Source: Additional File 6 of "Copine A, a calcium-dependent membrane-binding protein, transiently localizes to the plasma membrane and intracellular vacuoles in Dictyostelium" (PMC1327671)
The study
The authors identify copine genes in the amoeba Dictyostelium discoideum and examine one of them, cpnA. Copines are soluble proteins with two C2 domains and an A domain. They follow CpnA in living and fixed cells using a GFP tag.

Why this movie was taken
It is part of a live-cell disruption assay. Wildtype (strain NC4A2) cells overexpressing GFP-CpnA, with GFP at the N-terminus, were placed in plain water on a glass bottom dish and scanned with the argon laser at full power, a treatment intended to break the plasma membrane. Companion movies use water with EGTA, or cells expressing GFP alone. Single panel, greyscale; brightness reports GFP-CpnA fluorescence. Laser scanning confocal, 60× water dipping objective, one image every 2.5 s, 72 frames (about 3 min if all frames are consecutive). No clock or scale bar is seen in the frames checked; pixel size is not given.

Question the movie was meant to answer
Where is GFP-CpnA in the cells, and does its distribution change, and how, when cells are disrupted?

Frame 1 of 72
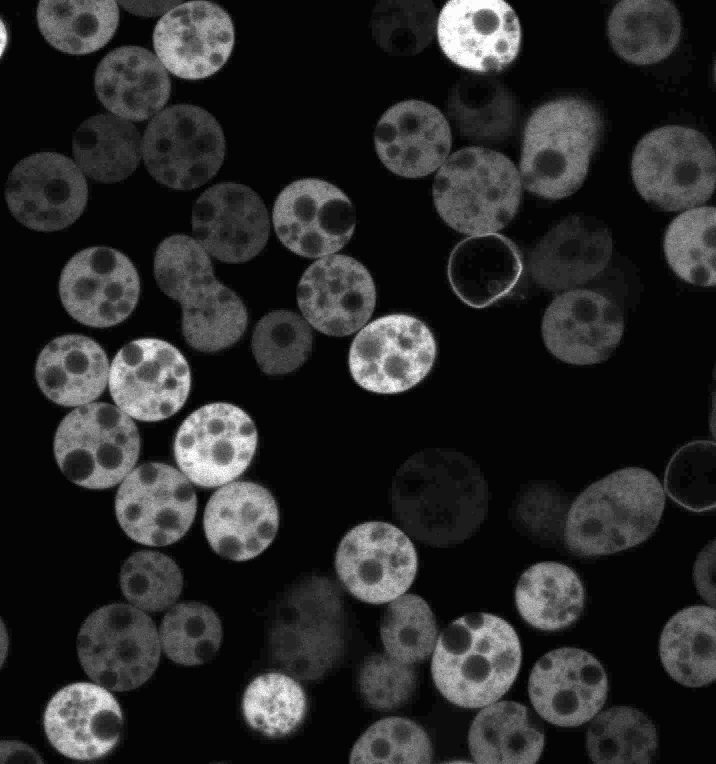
Dictyostelium amoebae in plain water hold most of their GFP-CpnA as a soluble cytosolic protein: in nearly every cell the signal fills the cytoplasm evenly, with no brighter rim at the plasma membrane. CpnA has two C2 domains, a module that in many proteins binds acidic phospholipids when calcium rises, and an A domain thought to bind partner proteins. At the low calcium of a resting cytosol, the C2 domains would be expected to leave CpnA mostly off membranes.

The round bodies that exclude CpnA are probably endosomes and contractile vacuole bladders, which normally collect and expel water that enters by osmosis. Some of the greyer discs may be nuclei. Most cells are round and without pseudopods, as expected under hypo-osmotic stress. Brightness differs widely between cells, probably from unequal expression and, for the blurred ones, from lying out of focus.

The laser is meant to break the plasma membrane, testing whether CpnA simply leaks out or binds membrane as calcium, from the medium or internal stores, reaches it. Two cells already look disrupted: their interiors are nearly empty, yet CpnA outlines their edge. They have probably lost their soluble pool while keeping a membrane-bound fraction, but how they got there was not filmed.

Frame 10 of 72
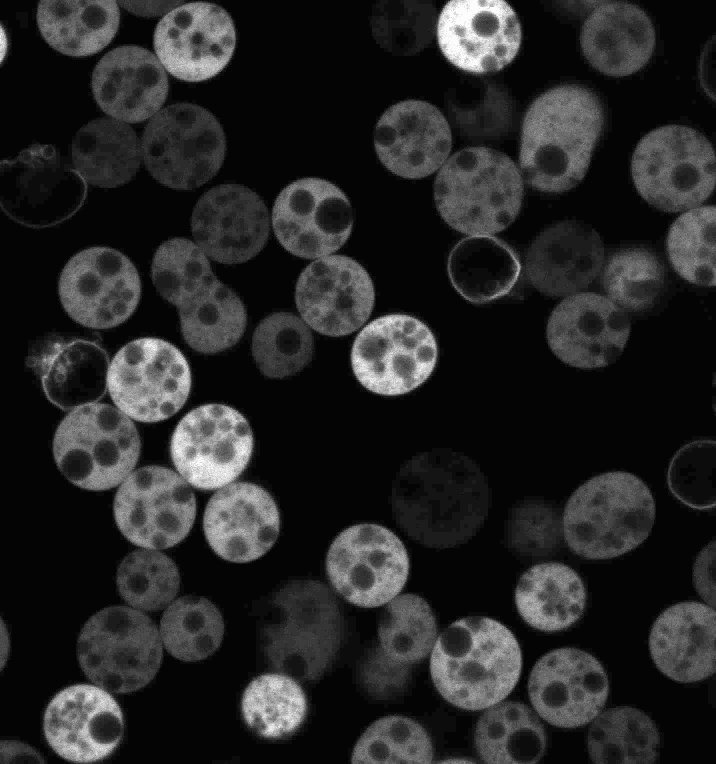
At least three amoebae burst in this interval, and each switches CpnA from soluble to membrane-associated. The cell at the left of the central cluster is intact at frame 5, evenly dimmer without a rim at 6, and by 7 its cytosol is empty, CpnA traces its edge, and labelled membranous material spills from one side. The dimmer cell at the left border follows the same order: dimmer but rimless at 7, a rimmed ghost at 8. A third cell enters at the right border already rimmed and half drained at 8, and is empty by 9.

The two cells seen beforehand had no bright rim, so the rim probably reflects CpnA recruited as the membrane failed, not only a bound fraction left behind as the first note implied. Some leakage seems to come first, although bright cytosol could hide an early rim. Small rings inside the cluster's ghost and in the spilled material suggest CpnA also coats internal vesicles. Calcium entering from the water or released from stores, acting through the C2 domains, would explain this speed, but calcium is not measured here.

Most neighbours, equally scanned, keep diffuse CpnA, tying the switch to each cell's own rupture rather than to illumination alone.

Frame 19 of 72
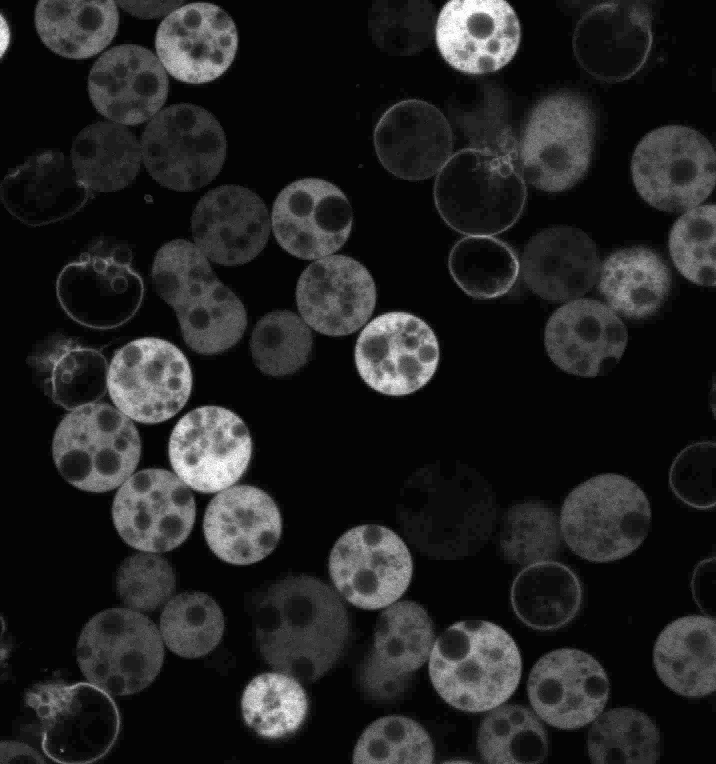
At least seven more amoebae rupture, and each loses soluble CpnA while CpnA appears at its edge. The bright cell at the lower left shows the order: intact at frame 15, it is about half drained at 16 with a rim only along the side where material spills, has a rim all round over a still-grey interior at 17, and is nearly empty by 19. CpnA therefore binds membrane while the cytosol is still leaving, and first near the breach, as expected if calcium enters there, though calcium is not measured.

Other cells agree. The isolated cell above the central cluster has a partial rim at frame 13 on the side where rings gather at 14. One cell in the upper group at frame 19 has a rim that is strongest on one side and keeps much of its cytosolic signal, probably because it was caught early. In several ghosts CpnA coats rings gathered at the breach, supporting binding to vesicles, perhaps former vacuoles.

Bright and dim cells both burst, so expression level alone does not decide rupture. The ghost at the left border now has a weaker rim, through bleaching, CpnA loss or membrane collapse.

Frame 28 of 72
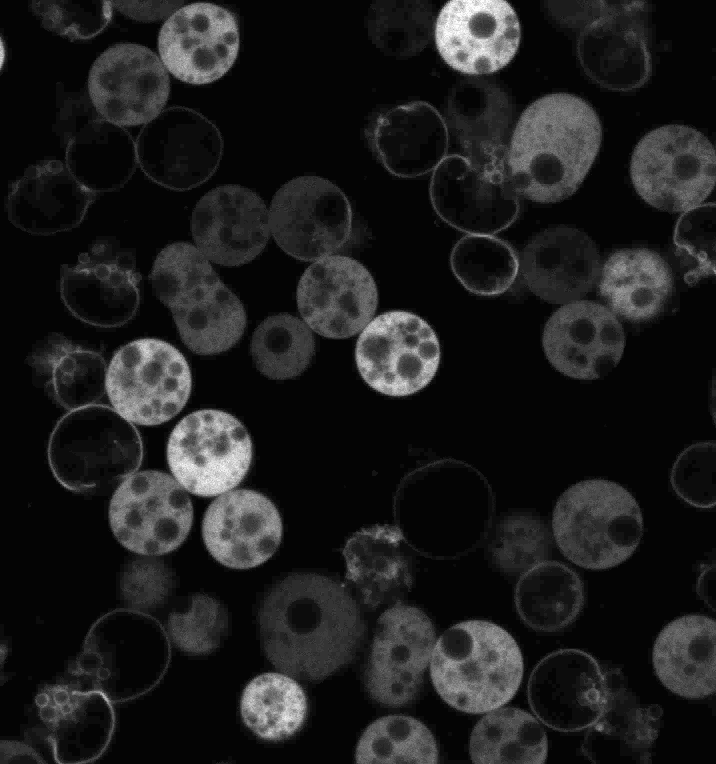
About eleven more amoebae rupture, and in each CpnA leaves the cytosol as a membrane-bound fraction appears at the edge or on internal membranes. A cell in the lower-left chain is uniform at frame 21, dimmer without a clear rim at 22, rimmed over a grey interior at 23 and empty by 25. Leakage may therefore start just before visible binding, although bright cytosol could hide an early rim.

A cell in the central group is caught at frame 28, intact one frame earlier. Its rim is strongest on the side where cytosol is escaping, as expected if calcium enters at the breach and recruits CpnA there first.

The half-drained cell of frame 19 had been caught early: it is empty by frame 21. Another cell collapses between frames 25 and 27 into crumpled CpnA-coated membrane, so not all ghosts stay round. Some older ghosts fade or fold inward, while the intact cells still show no rim.

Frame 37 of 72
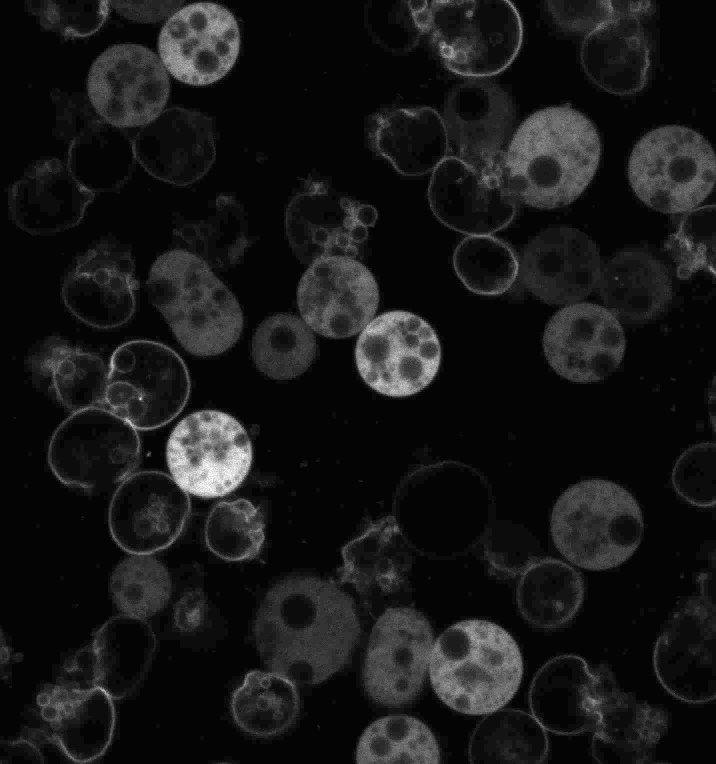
About a dozen more amoebae rupture, and CpnA now marks internal membranes as clearly as the cell edge. In the lower-left chain, one cell goes from intact at frame 29 to a rimmed, evenly grey interior at 31; by 33 it has lost most of its soluble CpnA and a cluster of small labelled rings stands out. Some of these rings are probably the former vacuoles, now coated with CpnA, though fragmentation could also make smaller vesicles.

Its neighbour drains and gains a rim between frames 28 and 29, then shrinks and crumples over several more frames as rings gather on one side. Switching is thus fast, while remodelling is slower, probably as osmotic pressure is released and contents push through the breach.

The very bright upper cell stays diffuse through frame 33, then gains a rim at 34, so abundant CpnA alone does not force binding. A two-lobed cell rounds into an oval without a rim, suggesting that shape change without rupture is not enough.

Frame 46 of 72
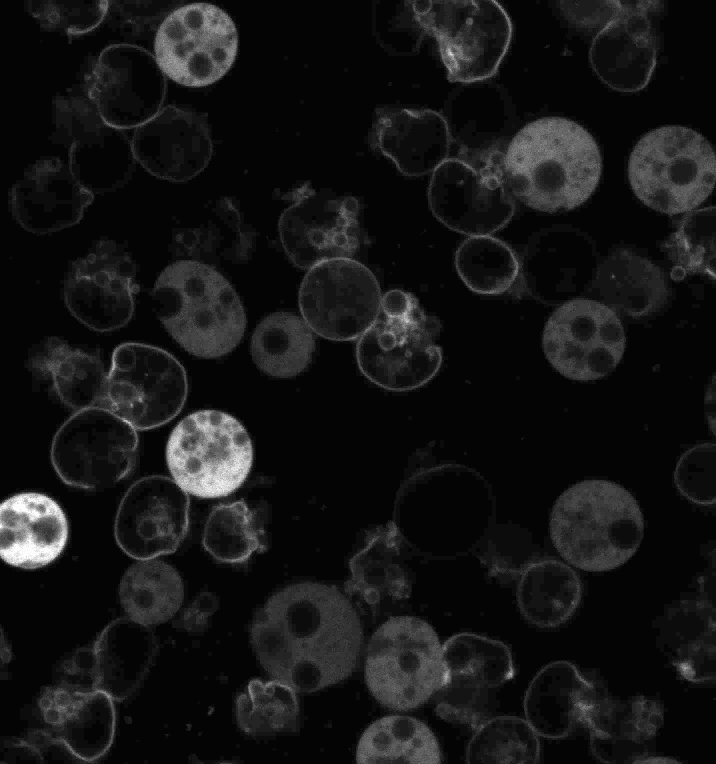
At least six more amoebae rupture, and CpnA again leaves the cytosol as membranes become labelled. The bright lower-central cell is uniform at frame 39; by frame 40 it is largely drained, with a rim and brighter CpnA beside its neighbour. Its envelope stays rounded at 41 but has collapsed by 43, so CpnA relocates within a frame or so, ahead of the membrane's mechanical collapse. The bright central cell bursts between frames 41 and 43, leaving CpnA-coated rings bulging through an open gap in its rim, probably former vacuoles and other organelles pushed out.

The cell touching it keeps its dark vacuoles through frame 45, then at 46 shows a rim around a dimmer, even interior, an early stage of the switch. Two dim cells lose their soluble CpnA yet leave barely visible outlines, probably because they express less or lie out of focus.

A very bright cell that drifts in by frame 39 stays diffuse through 46, as do other survivors, so binding still follows rupture.

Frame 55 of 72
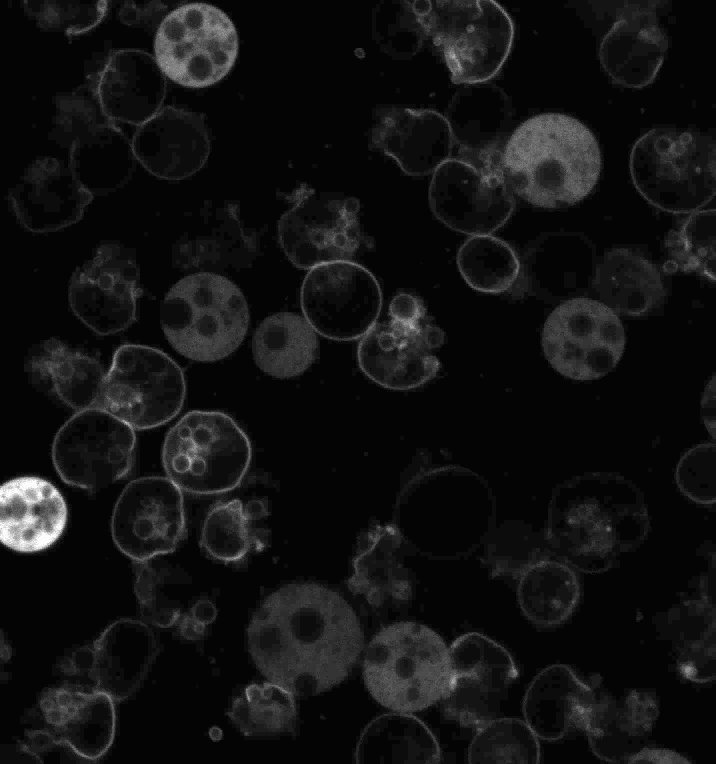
Five more amoebae rupture, and CpnA becomes membrane-bound in all of them. The bright cell in the left chain is intact at frame 49, has a rim all round over a grey interior at 50, and by 51 has lost nearly all its soluble CpnA, leaving a rim around small labelled rings. The rings are similar in size to its former dark vacuoles, strengthening the case that CpnA coats vacuoles. They stand out more through frame 55 while the interior stays dark, perhaps because they cluster or move into focus. The envelope stays nearly round, becoming only slightly wavy.

The cell at the bottom edge is half drained at frame 52 with a rim along only part of its edge, and rimmed all round by 53, so binding again begins while cytosol remains and does not cover the whole edge at once. The dim cell below the chain has only a faint rim at 49 and is crumpled by 51, so envelope collapse varies between cells.

The central cell caught at frame 46 drains but stays round. The formerly two-lobed cell, now oval, rounds further without a rim, as does a second such cell at the lower centre, and the other intact cells keep diffuse CpnA.

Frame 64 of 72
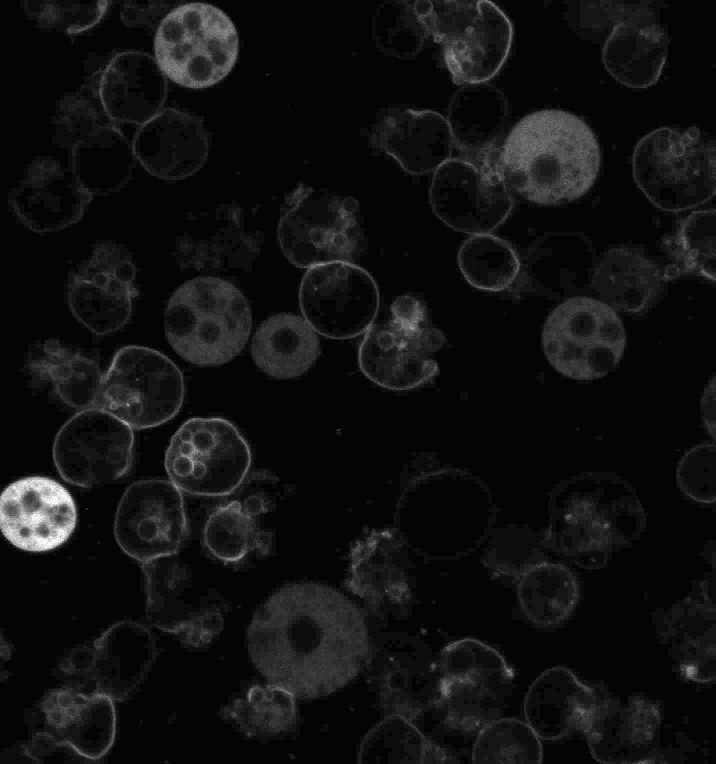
Only one clear rupture occurs in this interval, as few intact amoebae remain. The cell at the lower centre, one of the two that had rounded from a two-lobed shape, still holds uniform, soluble CpnA at frame 62 and has lost it at 63, so its cytosol escapes within about 2.5 s. It leaves faint CpnA-labelled rings and fragments with barely any outline, unlike the crisp ghosts elsewhere. Its envelope probably tore apart or collapsed out of focus, so loss of soluble CpnA does not always leave a bright rim. The ghosts touching it change shape as it bursts, perhaps because it had been pressing on them.

The ringed ghost in the left chain keeps CpnA on its envelope and vacuole-sized rings about 30 s after draining, its rim only about a tenth dimmer, even as the envelope wrinkles and shrinks slightly. The bound pool is thus stable, or exchanges without much net loss, while calcium presumably stays available.

The seven clearly visible intact cells, including the very bright one at the left border, keep diffuse CpnA without a rim despite continued scanning.

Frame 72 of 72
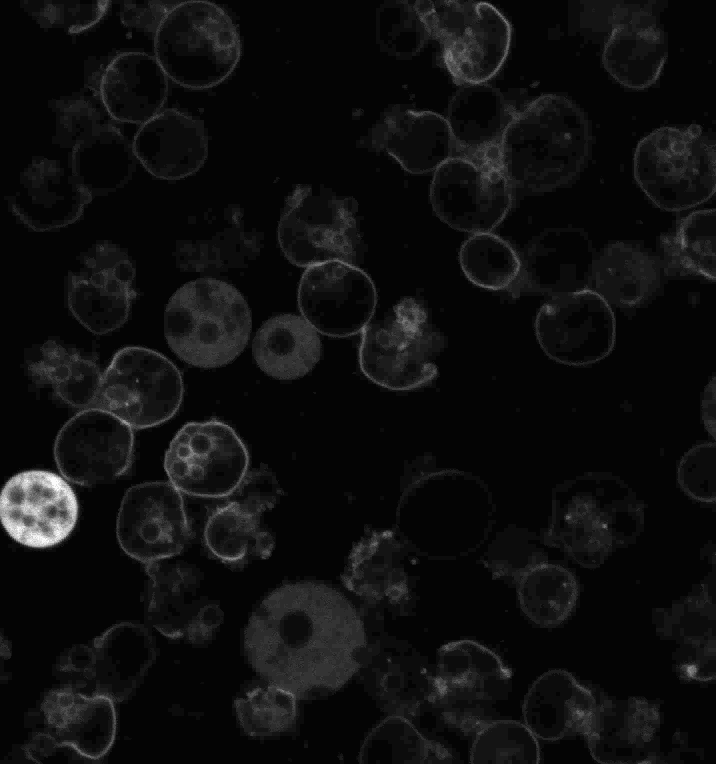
Three of the seven clearly visible intact amoebae rupture, and CpnA again moves from cytosol to membrane in each. The large upper-right cell is intact at frame 64, evenly dimmed without a clear rim at 65, and drained with a faint rim by 67, again suggesting that leakage can precede visible binding. The cell below it goes from uniform at frame 65 to an almost empty, rimmed ghost at 67. Its envelope then opens and curls inward, so slower membrane remodelling follows CpnA's switch. The upper-left cell changes between frames 69 and 71.

CpnA-coated rings, probably vacuoles, remain in the upper-left ghost but not in the other two, where the vacuoles may have burst, escaped or left the focal plane.

Four clearly visible cells keep diffuse CpnA at the end. Three were scanned throughout; the brightest drifted in by frame 39 and was scanned in this field for about 85 s. CpnA binding thus tracks rupture rather than light exposure or expression level. Calcium entry remains the likely trigger: in the companion EGTA movie cells empty without leaving labelled rims, and in the GFP-alone movie they do too, so GFP itself does not explain the binding.

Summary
Intact *Dictyostelium* amoebae hold most GFP-CpnA as a soluble cytosolic protein, excluded from vacuoles and absent from any clear plasma-membrane rim. As individual cells rupture, most soluble CpnA escapes and a smaller fraction binds the cell envelope and internal membranes. Two cells were already ghosts at 0 s. The first three filmed ruptures came at about 10-20 s (frames 5-9), and over forty followed asynchronously, mostly before 115 s (frame 46).

The switch usually took 2.5-10 s; envelopes then crumpled or curled more slowly, while some stayed round. The rim of one initial ghost lasted the whole movie, ending at about 40% of its starting brightness; bleaching probably contributes, since intact cells also dimmed. At 177.5 s, four clearly visible cells still held diffuse CpnA, one of which had drifted in by frame 39.

Calcium entering through the breach and engaging the C2 domains is the likely trigger, but calcium was not measured. Hypo-osmotic stress may have contributed to rupture alongside the laser.

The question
The movie clearly answers where GFP-CpnA is and how its distribution changes. It is diffuse in intact cells (frame 1); after rupture it marks the cell edge and internal rings, probably vacuoles and other organelles (frames 19, 37, 55). Frames 15-19 and 29-33 show intermediates with a rim around still-grey cytosol, so binding occurs during leakage. Intact neighbours stay diffuse, linking the switch to each cell's own rupture.

The mechanism is answered only partly by this movie, which cannot show that calcium is required, identify the organelles, or exclude a weak membrane-bound pool hidden by bright cytosol. The companion movies support calcium dependence: cells in EGTA, and cells with GFP alone, empty without leaving labelled rims, although an unlabelled envelope would be invisible there. In other work calcium ionophore drives copines, CpnA included, onto membranes and EGTA prevents it, and in fixed cells CpnA marks plasma membrane, contractile vacuoles and endolysosomal organelles [PMC6048903].

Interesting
1. CpnA appears to bind first near the breach. Several cells caught half drained (frames 13, 16, 18, 19, 24, 28) had a partial rim, strongest on the side where cytosol or rings came out, and other cells dimmed before a rim was visible. This could reflect a spreading calcium front or local membrane repair. Confidence is moderate, since folded membrane also looks brighter. Test with faster imaging, a calcium indicator and a membrane dye.

2. Vacuoles appear fewer and larger in several surviving cells between frames 1 and 55, and some stay visible in place for over 100 s. In this strain, marker-labelled contractile vacuoles in water lasted about 34 s on average [PMC7262877], so these may be other organelles, or vacuoles that fuse, swell or fail to empty, perhaps preceding rupture. Confidence is low to moderate, because cells can rotate or shift focus. Test with three-dimensional imaging of contractile-vacuole and endosome markers, with and without laser exposure or osmotic support.

3. A two-lobed amoeba becomes oval by frame 37 and round by frame 55 without rupturing; a second, with one lobe out of focus at first, does the same before bursting at frame 63. They could be divisions reversing, or cells losing cortical tension. The change is clear, its cause uncertain. Test with myosin II and nuclear markers, comparing water with isotonic buffer.

